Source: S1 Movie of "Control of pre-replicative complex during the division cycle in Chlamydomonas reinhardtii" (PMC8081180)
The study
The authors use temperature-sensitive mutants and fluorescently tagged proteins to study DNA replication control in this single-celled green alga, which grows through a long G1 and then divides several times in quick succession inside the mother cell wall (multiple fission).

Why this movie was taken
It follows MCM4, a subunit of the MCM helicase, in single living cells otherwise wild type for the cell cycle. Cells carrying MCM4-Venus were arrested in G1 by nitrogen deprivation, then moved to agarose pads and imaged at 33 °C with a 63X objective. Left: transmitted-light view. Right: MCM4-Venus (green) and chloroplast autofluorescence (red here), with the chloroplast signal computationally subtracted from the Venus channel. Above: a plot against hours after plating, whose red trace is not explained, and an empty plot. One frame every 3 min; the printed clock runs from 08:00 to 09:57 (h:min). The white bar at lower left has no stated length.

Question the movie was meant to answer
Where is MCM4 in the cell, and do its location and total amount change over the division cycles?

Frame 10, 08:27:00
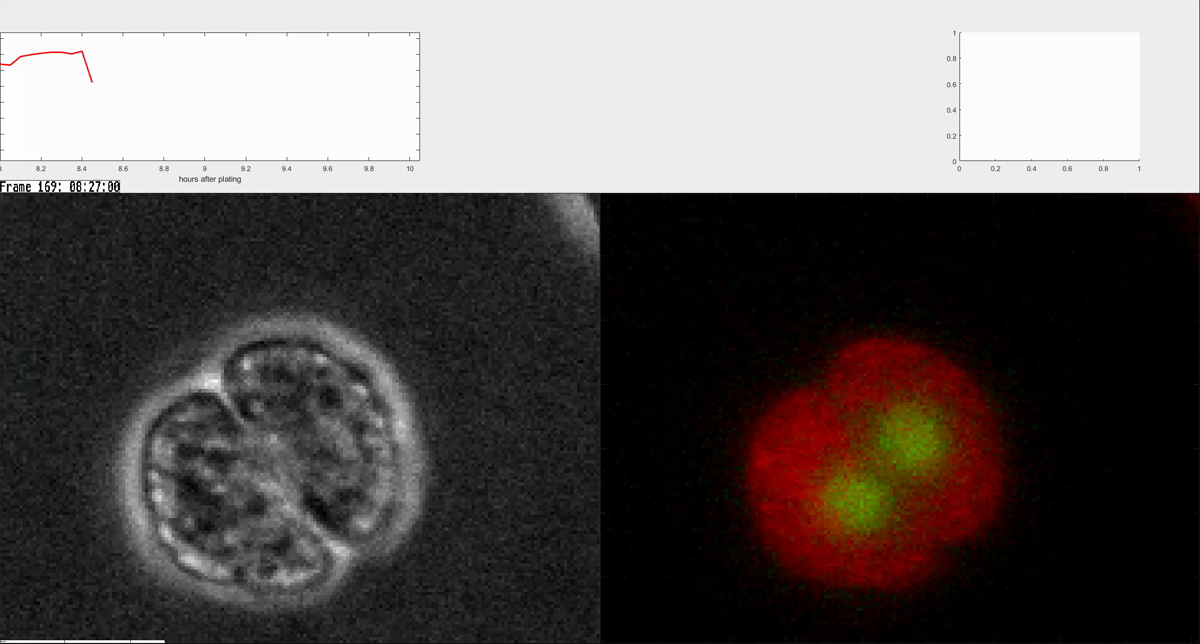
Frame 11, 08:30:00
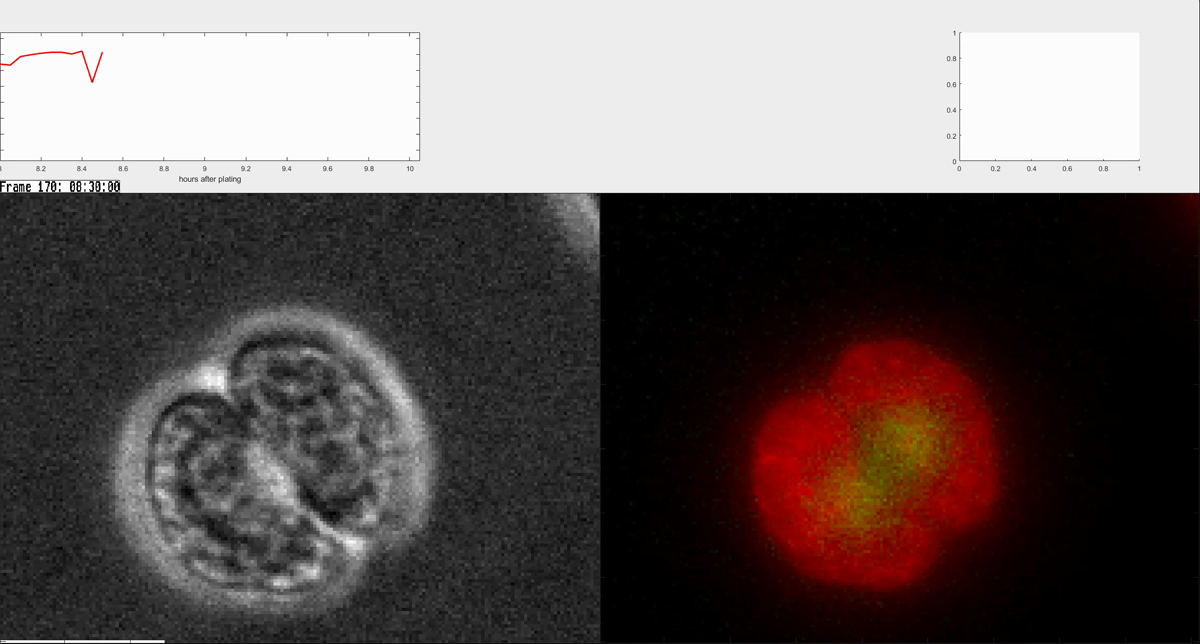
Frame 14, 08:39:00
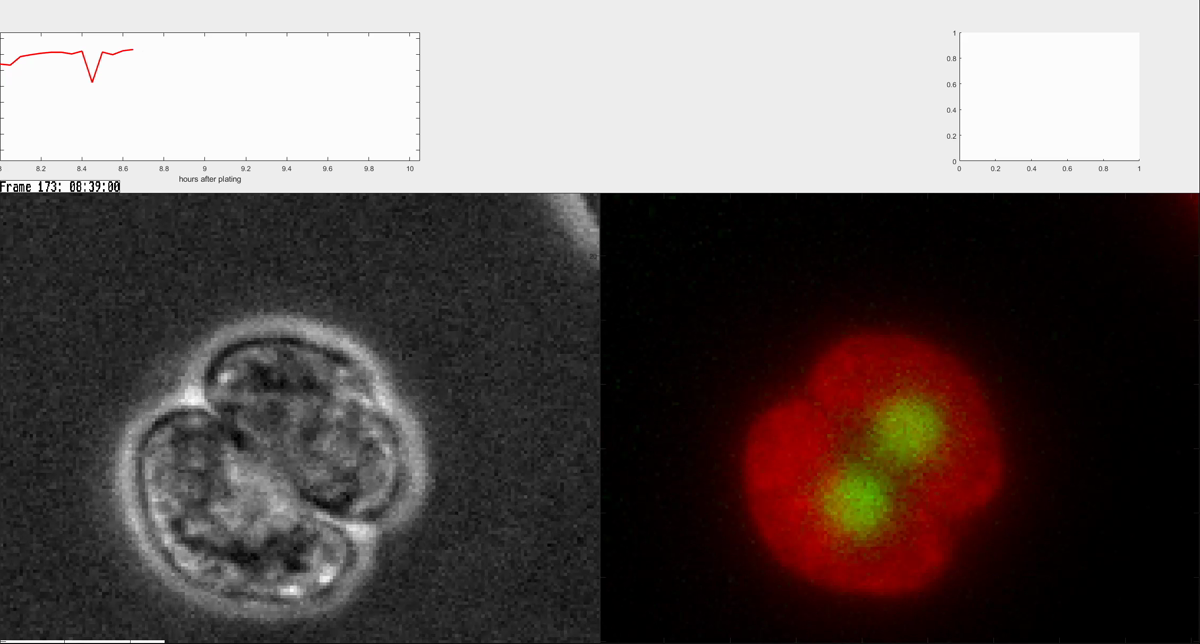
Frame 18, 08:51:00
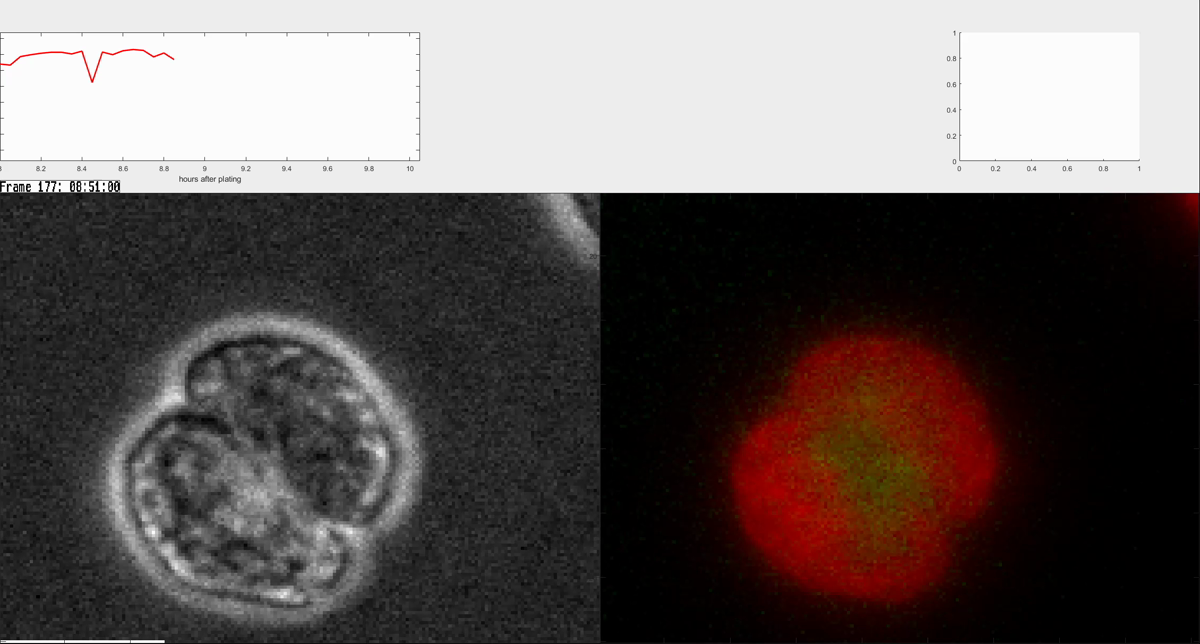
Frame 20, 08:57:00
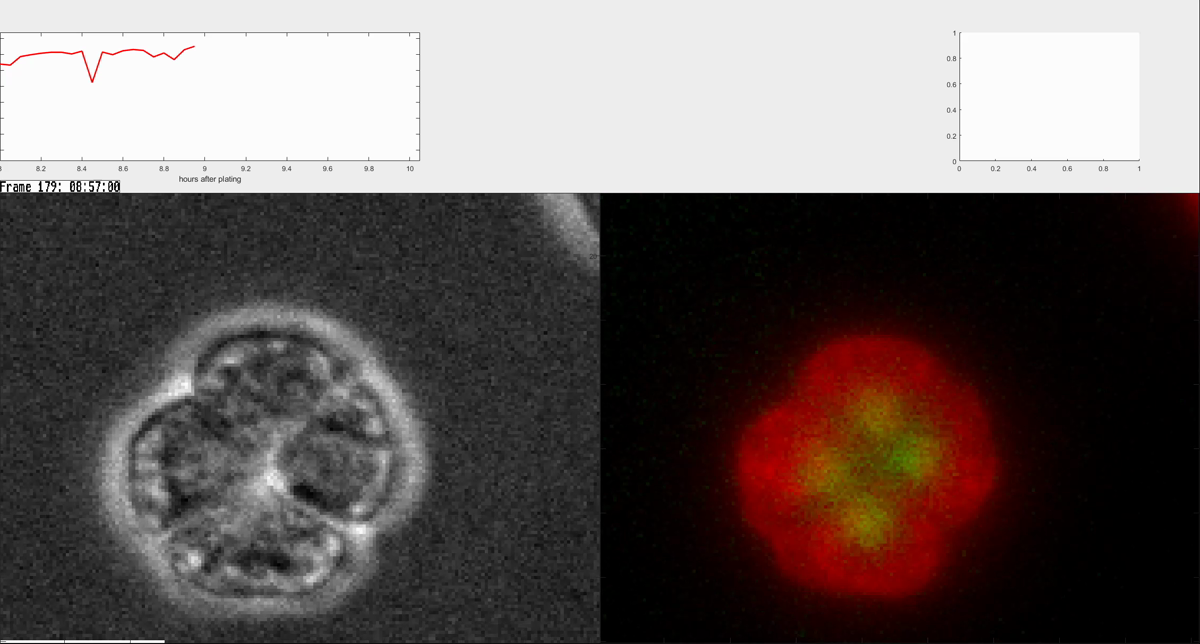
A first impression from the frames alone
Mitotic synchrony is lost once the boundaries look complete. Seen: from 08:27 to 08:51 the middle of the first cleavage plane is never clearly resolved, and the two daughters release MCM4 together by 08:51. At 08:48 their MCM4 patches almost merge across the middle. Continuous boundaries between all cells appear only around 09:06-09:12. In the next round MCM4 is released cell by cell: one nucleus is lost by 09:54, others by 09:57, and one patch still persists. Inference: the daughters may share cytoplasm through an unsealed centre during the second mitosis, keeping their CDK state in step, and drift apart after sealing. Alternatives: asynchrony simply accumulates with each round, or differs with daughter size.

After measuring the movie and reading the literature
Slightly staggered third division in one algal cell
In one dividing algal cell two daughter nuclei release a replication protein in the same 3-minute frame while the four nuclei of the next round do so at least one frame apart, but the only other cell of the paper that can be scored does that next round in step, so the stagger is more likely an ordinary timing difference than the closing of a shared cytoplasm.

The test that would decide the cause, exchange of a diffusing protein between daughters with a membrane marker, cannot be run on these movies. What follows is timing and appearance only, and the staggered third round was seen in 1 of 2 cells that could be scored.

Chlamydomonas divides several times inside one wall, and MCM4 leaves each nucleus for about one 3-minute frame at mitosis. The first reader saw two daughters release it together and four granddaughters one by one, and proposed a shared cytoplasm through an unsealed centre.

The timing is real in this cell. In round 2 both nuclei fall together, to 0.29 and 0.24 of their earlier contrast at frame 18. In round 3 the right nucleus falls to 0.26 at frame 39 while the left is at 0.97; the left falls to 0.22 at frame 40, and the bottom is at 0.74 when the movie ends. The bright neighbour rules out a dim frame, and nothing is saturated. Top and bottom are ambiguous, since a joint dip at frame 11 shows that smaller changes occur without mitosis.

The boundary evidence is weak. The first plane is hard to see at frames 9-16 but a ridge crosses it at frame 17, before the joint release; at frame 18 it is weaker again. The left-right boundary is clear at frames 23-29, then lies within ordinary texture in 7 of 11 later frames, yet left and right release out of step. Transmitted light in one plane cannot say which membranes are closed.

Round 2 is in step in 3 of 3 cells (S1, Fig 6A/C, S5). That is compatible with either reading. But the Fig 6 cell loses all four nuclei in one frame in round 3, from a tetrad with visible boundaries, the reader's own refuting case within the limits of transmitted light. S5 ends at four cells; S2 and S4 make no tetrads. Fig 5 cannot resolve the question.

A later study reports highly synchronous spindles among progeny, and C. reinhardtii daughters are described as completely separated.

Independent timing errors of 0.5-2 minutes per nucleus give S1's pattern 28-41% of the time. Against my reading, one common error for all three cells fits only moderately: at most 12%, and 0.3% or less if the bottom nucleus counts as another frame late. Mother cells may differ in variability, or something may differ in this one.

I conclude that one cell shows a lag of at least one frame, probably ordinary variation around a known synchrony. The shared-cytoplasm reading is unsupported, not excluded.

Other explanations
1. Shared cytoplasm until the centre seals (about 5%). For: the middle of the first plane is unclear at frames 9-16, and partly at 18; round 2 is in step in 3 of 3 cells. Against: round 3 is in step in the Fig 6 tetrad; a line crosses the plane at frame 17; left and right later look unseparated yet release out of step; C. reinhardtii daughters are described as completely separated. None of these proves when membranes close.
2. Lineage-correlated drift (about 15%, compatible with the best explanation). Right, and probably top, both from the upper-right daughter, go before left and bottom. The first two being sisters happens 1 time in 3 by chance, and top is ambiguous.
3. Size or content difference (about 5%). Left and right nuclei are brighter than top and bottom but do not release together; volumes cannot be measured in one plane.
4. Focus or imaging artefact (about 5%). Rejected for right versus left; not excluded for top and bottom, since frame-wide dips occur (frame 11).

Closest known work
Nearest: PMC9448001 (opened). Single-plane 3-min time-lapse with EB1-mNeonGreen: spindle formation and breakdown 'highly synchronous in progeny within a single cell'; two simultaneous spindles in round 2 almost invariably, four in favourable round-3 cells. Same: in-step rounds among progeny. Left as new: only that one cell's nuclei release MCM4 at least one frame apart in round 3. That paper does not quantify within-cell lags or test exchange; its SDs (37+/-3 and 41+/-5 min between spindles) are between mother cells.
PMC5717801 (opened): C. reinhardtii daughters completely separated, unlike bridged colonial relatives; DRP1 at the first plane finished by the four-cell stage. Differs: fixed cells, not timed against the second mitosis.
PMC8081180 (source, opened). PMC9026201 (Volvox) seen only as a search hit.

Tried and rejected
Focus loss, dim frames and saturation as the cause of the right-left lag: rejected. Boundary contrast as a sealing measure: rejected. Lineage order as evidence of coupling: 1 in 3 by chance. One common timing noise for all three cells: best joint chance 0.12, 0.003 or less with the stricter count, so it is not claimed. S5 per-nucleus measurement: both nuclei are reduced together at frames 89-90 (peak mean 190 and 166, against 239 and 238), but the display is compressed, the right spot stays brighter, and on re-accumulation at frame 91 the spots are uneven (232, 226, 186), so a lag under one frame is not excluded. Fixed cells in Fig 5: not resolvable. S3 and S6 (cdkb1-1, cdc27-6) were not opened; cdkb1-1 keeps MCM4 nuclear and cdc27-6 arrests by the text, so round 3 is not expected.

